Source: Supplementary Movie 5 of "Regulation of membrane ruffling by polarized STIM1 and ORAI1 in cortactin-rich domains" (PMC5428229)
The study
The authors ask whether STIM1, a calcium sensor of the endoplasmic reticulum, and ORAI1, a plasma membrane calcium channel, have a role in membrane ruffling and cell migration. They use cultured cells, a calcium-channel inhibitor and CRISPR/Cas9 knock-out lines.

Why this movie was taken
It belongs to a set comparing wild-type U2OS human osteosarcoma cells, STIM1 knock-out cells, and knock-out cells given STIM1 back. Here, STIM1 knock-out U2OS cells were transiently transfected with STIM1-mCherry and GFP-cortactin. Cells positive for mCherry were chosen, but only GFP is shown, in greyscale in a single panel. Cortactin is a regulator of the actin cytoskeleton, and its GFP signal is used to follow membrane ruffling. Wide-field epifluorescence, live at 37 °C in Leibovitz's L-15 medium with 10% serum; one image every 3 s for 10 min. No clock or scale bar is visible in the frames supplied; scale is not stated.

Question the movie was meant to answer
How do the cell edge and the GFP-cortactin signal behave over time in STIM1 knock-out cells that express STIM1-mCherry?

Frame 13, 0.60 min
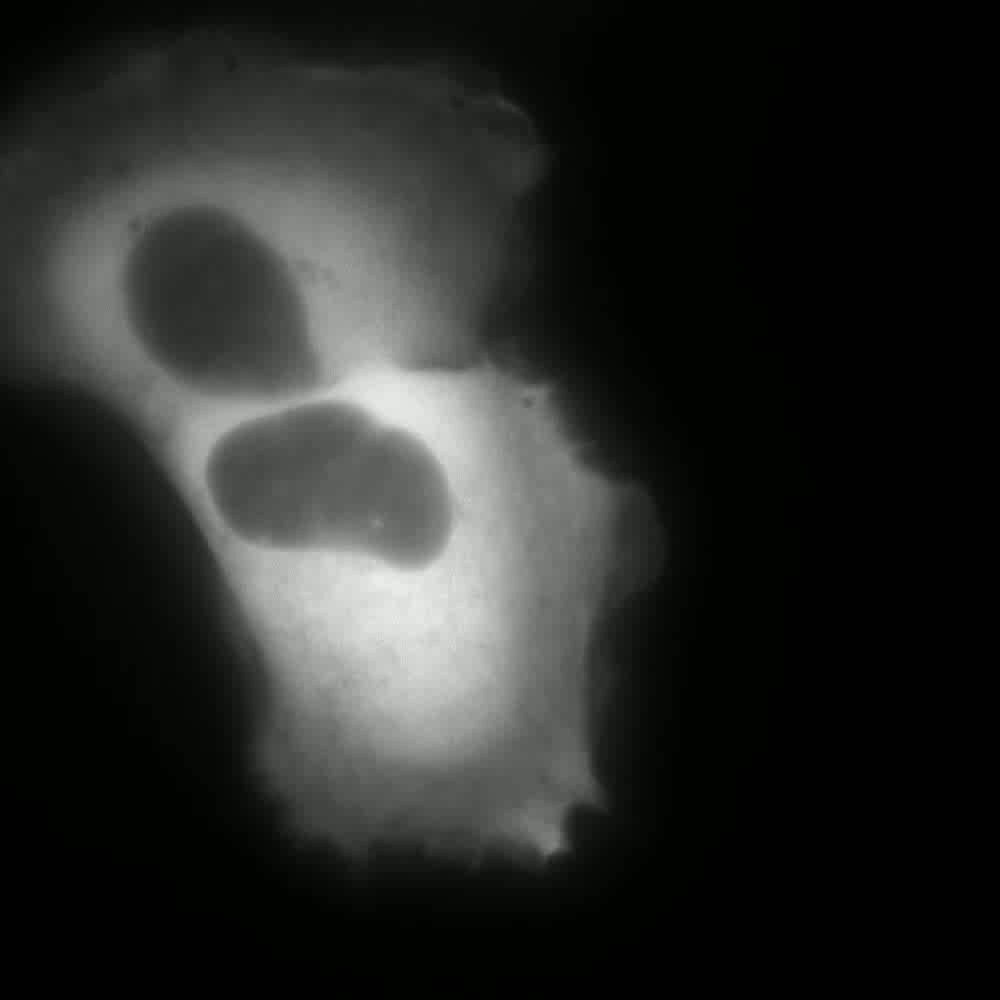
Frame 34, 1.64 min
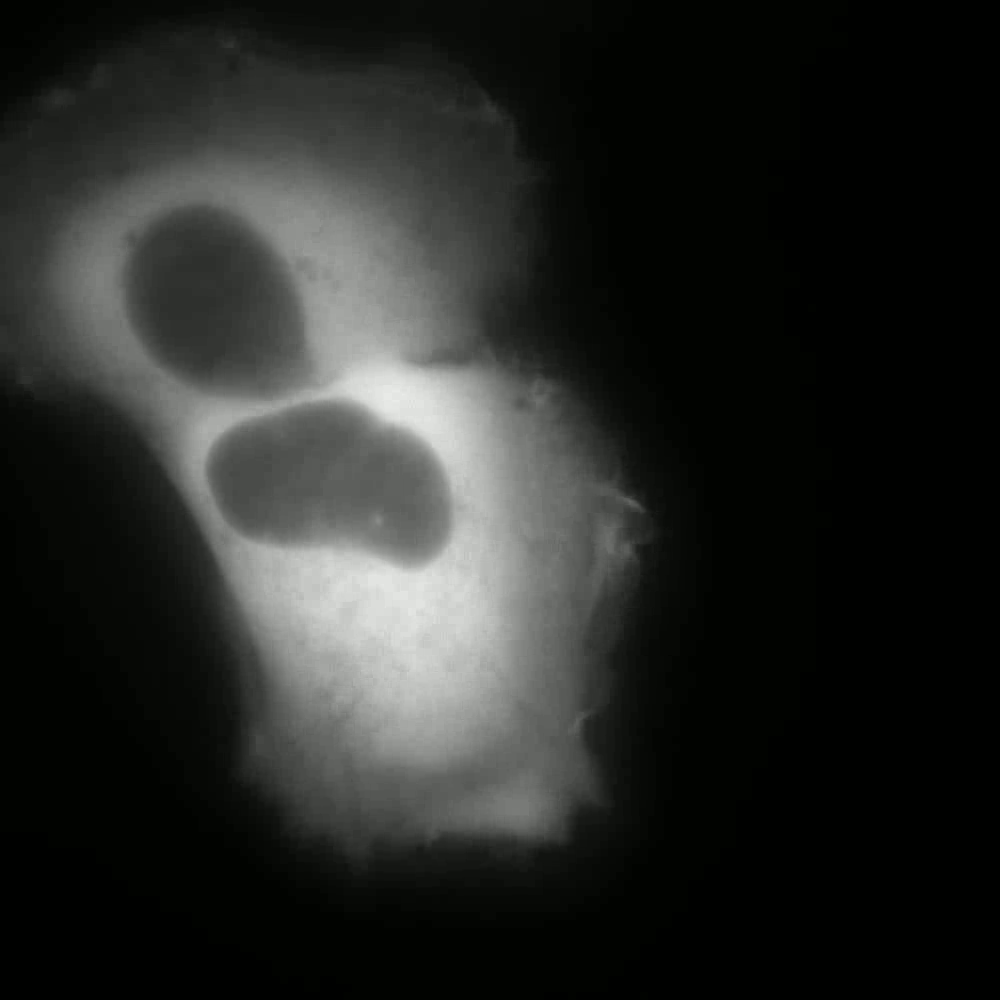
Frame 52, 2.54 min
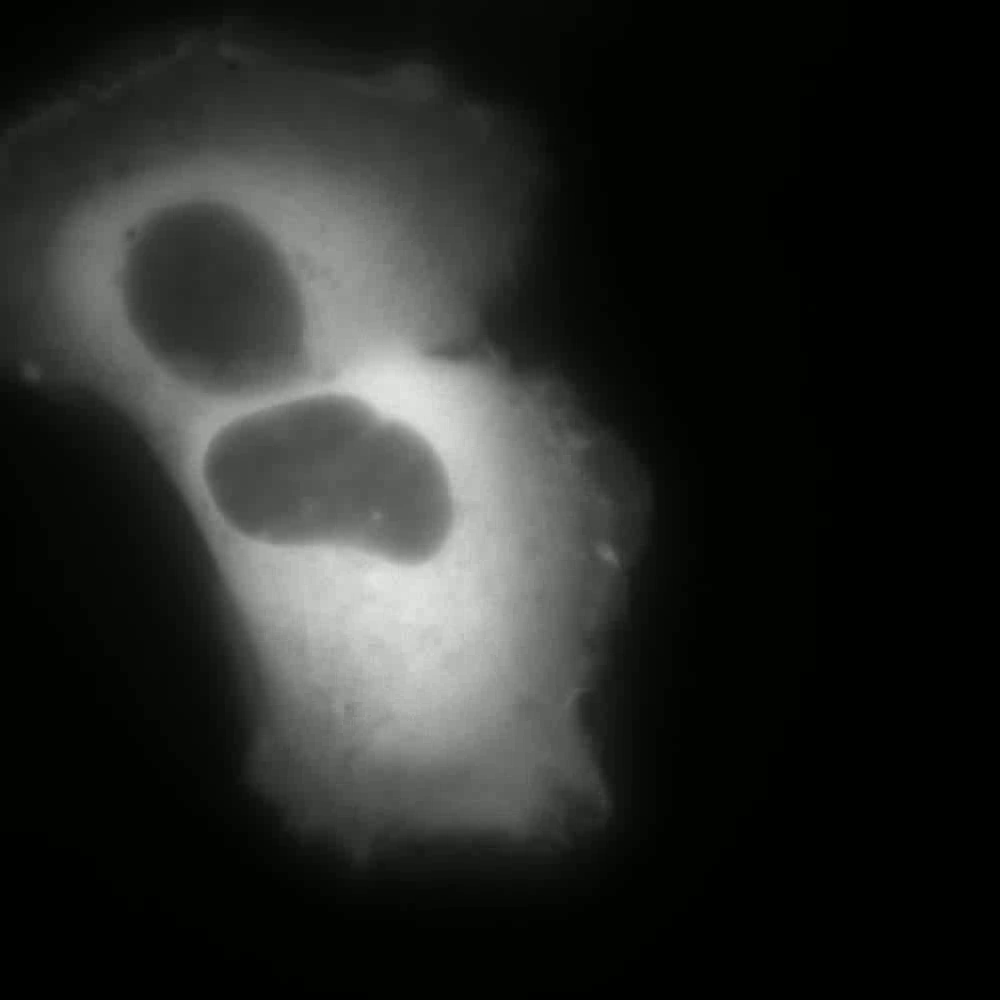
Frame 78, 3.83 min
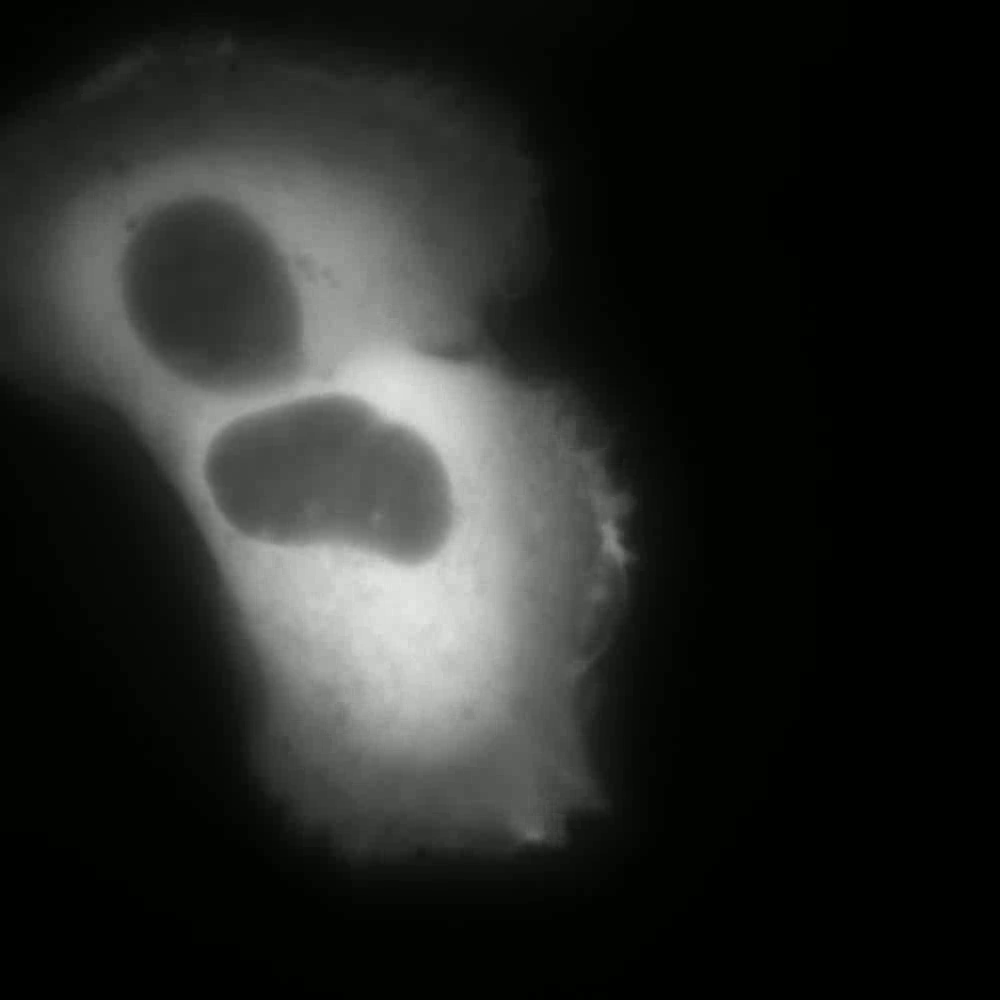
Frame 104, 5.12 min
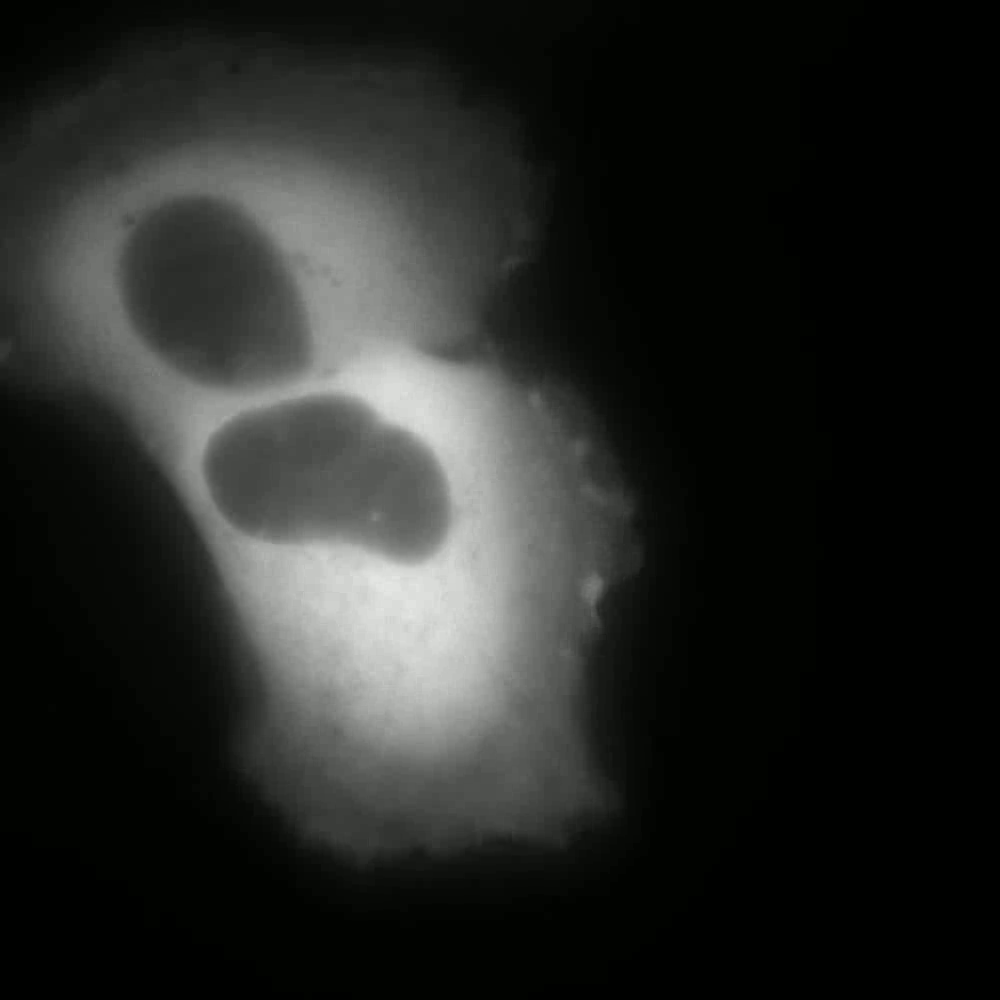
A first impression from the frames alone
Cortactin signal peaks as the edge folds or withdraws, while advancing sheets show almost no cortactin rim. Seen: the faint lobe at 0.6-1.1 min, the sheet at 2.2-2.8 min and the broad sheet at 7.4-8.6 min advance with low signal and no continuous bright rim. Sharp cortactin-rich folds follow at about 1.4-2.0, 3.4-4.5, 5.7-6.3 and 9.1-10 min, when that stretch is drawing in or ragged. Known: cortactin usually marks the Arp2/3-rich front of an advancing lamellipodium. Inference: either the sheets are too thin for wide-field imaging to show a rim, or protrusion starts with little cortactin (formin-driven or pressure-driven) and cortactin arrives later to stabilise folding actin. If real, the usual ruffling readout reports folding more than protrusion.

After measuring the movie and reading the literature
Cell-edge cortactin glows when sheets fold back
At one cell's margin, four advancing sheets had no bright cortactin outline and six bright folds all came while the edge was drawing in, which may simply be folded membrane stacking more fluorescent material in the light path; the cause was not tested.

What decides the cause could not be tested: this movie has one colour, so brightness cannot be divided by thickness, and the apparent time lag failed its control.

The brighter cell repeatedly pushes thin sheets from its right margin and then crumples them. In brightened close-ups the three listed sheets have no continuous bright outline, although one still carries a knot from the previous fold, and all four listed fold periods are bright. In windows I chose by eye, 4 of 4 advances fell smoothly to the edge with no peak at the tip, and 6 of 6 fold windows had the edge moving inward.

I traced the margin. Median ridge signal was 2.96 grey levels on advancing and 6.11 on retracting edge; the brightest 5% of points were 2.2% of advancing and 6.9% of retracting edge. Moving the same edge over a time-averaged still image did not give this contrast. But a smooth margin with no ruffles gave 2.80 against 4.19, so part of it may come from the tracking, and most retracting edge is not bright.

Timing is not shown. Brightness seems to trail velocity by 12 s, yet the still image gives a stronger correlation at 18 s. A simpler rim-contrast measure even had the opposite sign. A synthetic test says a rim of a few grey levels could be missed.

Lower signal during advance is seen in 4 of 4 other single-colour movies, without the still-image control. In wild-type and ORAI1-rescued cells the brightest points sit mainly on static edge, not retracting edge, so 'brightest while withdrawing' does not generalise. One C2C12 lobe advances dim and its margin then brightens.

The simplest reading, inferred at about 65%, is that a thin sheet holds little fluorescent protein in the light path and a folded one stacks it. In the two-colour movie the ORAI1-to-cortactin ratio at the rim hardly changes and rises with ridge signal, and Figure 7a shows both oscillating together. ORAI1 may bind cortactin, and the ratio was read from display colour, so this is only suggestive.

The paper plots this cell's oscillating intensity (Figure 4d) and attributes such dynamics to continuous protrusion, without relating brightness to edge direction in what I read; the supplementary PDF and Figure 6 were not opened. Ruffle collapse into bright compact folds is known (PMC8042924). What is left is a caution: in these movies cortactin intensity under-reports extension. Whether cortactin is truly scarce then is open.

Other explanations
1. Protrusion starts with little cortactin (formin- or pressure-driven) and cortactin arrives later: about 10%. For: no rim in 4 of 4 advances. Against: weak rim not excluded; the lag is matched by a still image. Untested directly.
2. Some real extra cortactin or branched actin in folds, on top of thickness: about 15%. For: folds much brighter than nearby sheet. Against: Movie 8 ratio gives no support, but is a poor marker.
3. Tracking artefact for the margin-wide statistics: the lag largely is one, and the left-edge control shows part of the median contrast may be. As the whole explanation of the visible events: about 7%, since they are visible without tracking.
4. Specific to STIM1 rescue: about 3%; lower signal during advance also in wild type, ORAI1 rescue and C2C12.

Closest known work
Nearest opened: PMC8042924 (passages): optogenetic Rac1 ruffles by lattice light sheet; on switching Rac1 off, membrane folds collapse into 'very bright compact structures' owing to contractility. Same: brightness on fold collapse. Differs: dorsal ruffles, not a cortactin signal at a cell margin. Left as new: only the caution that cortactin-intensity traces in this data set weight folds over extension.
PMC12752515 (passages): Rap2 recruited to retracting lamellipodia ruffles; cortactin is a fixed marker there.
PMC2973953 (passages): cortactin knockdown leaves protrusion rate unchanged but lamellipodia extend further and fail to retract; no cortactin timing in passages read.
PMC5923236 (passages): edge velocity against actin, Arp3, VASP with a diffuse HaloTag control, the analysis needed here; no cortactin in passages read.
PMC7171199 (passages): same group; 'spiking' of cortical ORAI1 and CTTN, no edge phase.
PMC5730206 (abstract only): IQGAP1 prefers retracting areas.

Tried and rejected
Velocity-signal lag: rejected, still image gives more. Raw rim brightness: rejected, r -0.49 v still-image -0.54. Rim-minus-inside contrast: lag-zero r +0.11, opposite in sign, rising to +0.14 at +30 s; dominated by the body gradient, not relied on but it goes against the reading. Smooth left edge as negative control: not clean, lag -0.31 and median 2.80 v 4.19, though its top-5% points are 0% advancing and 0% retracting. Upper dim cell: same direction, 1.23 v 2.43. Movie 8 velocity-ratio correlation: rejected, -0.18 v still-image -0.41; its display ridge was highest when static (6.68 advance, 8.56 static, 7.95 retract).

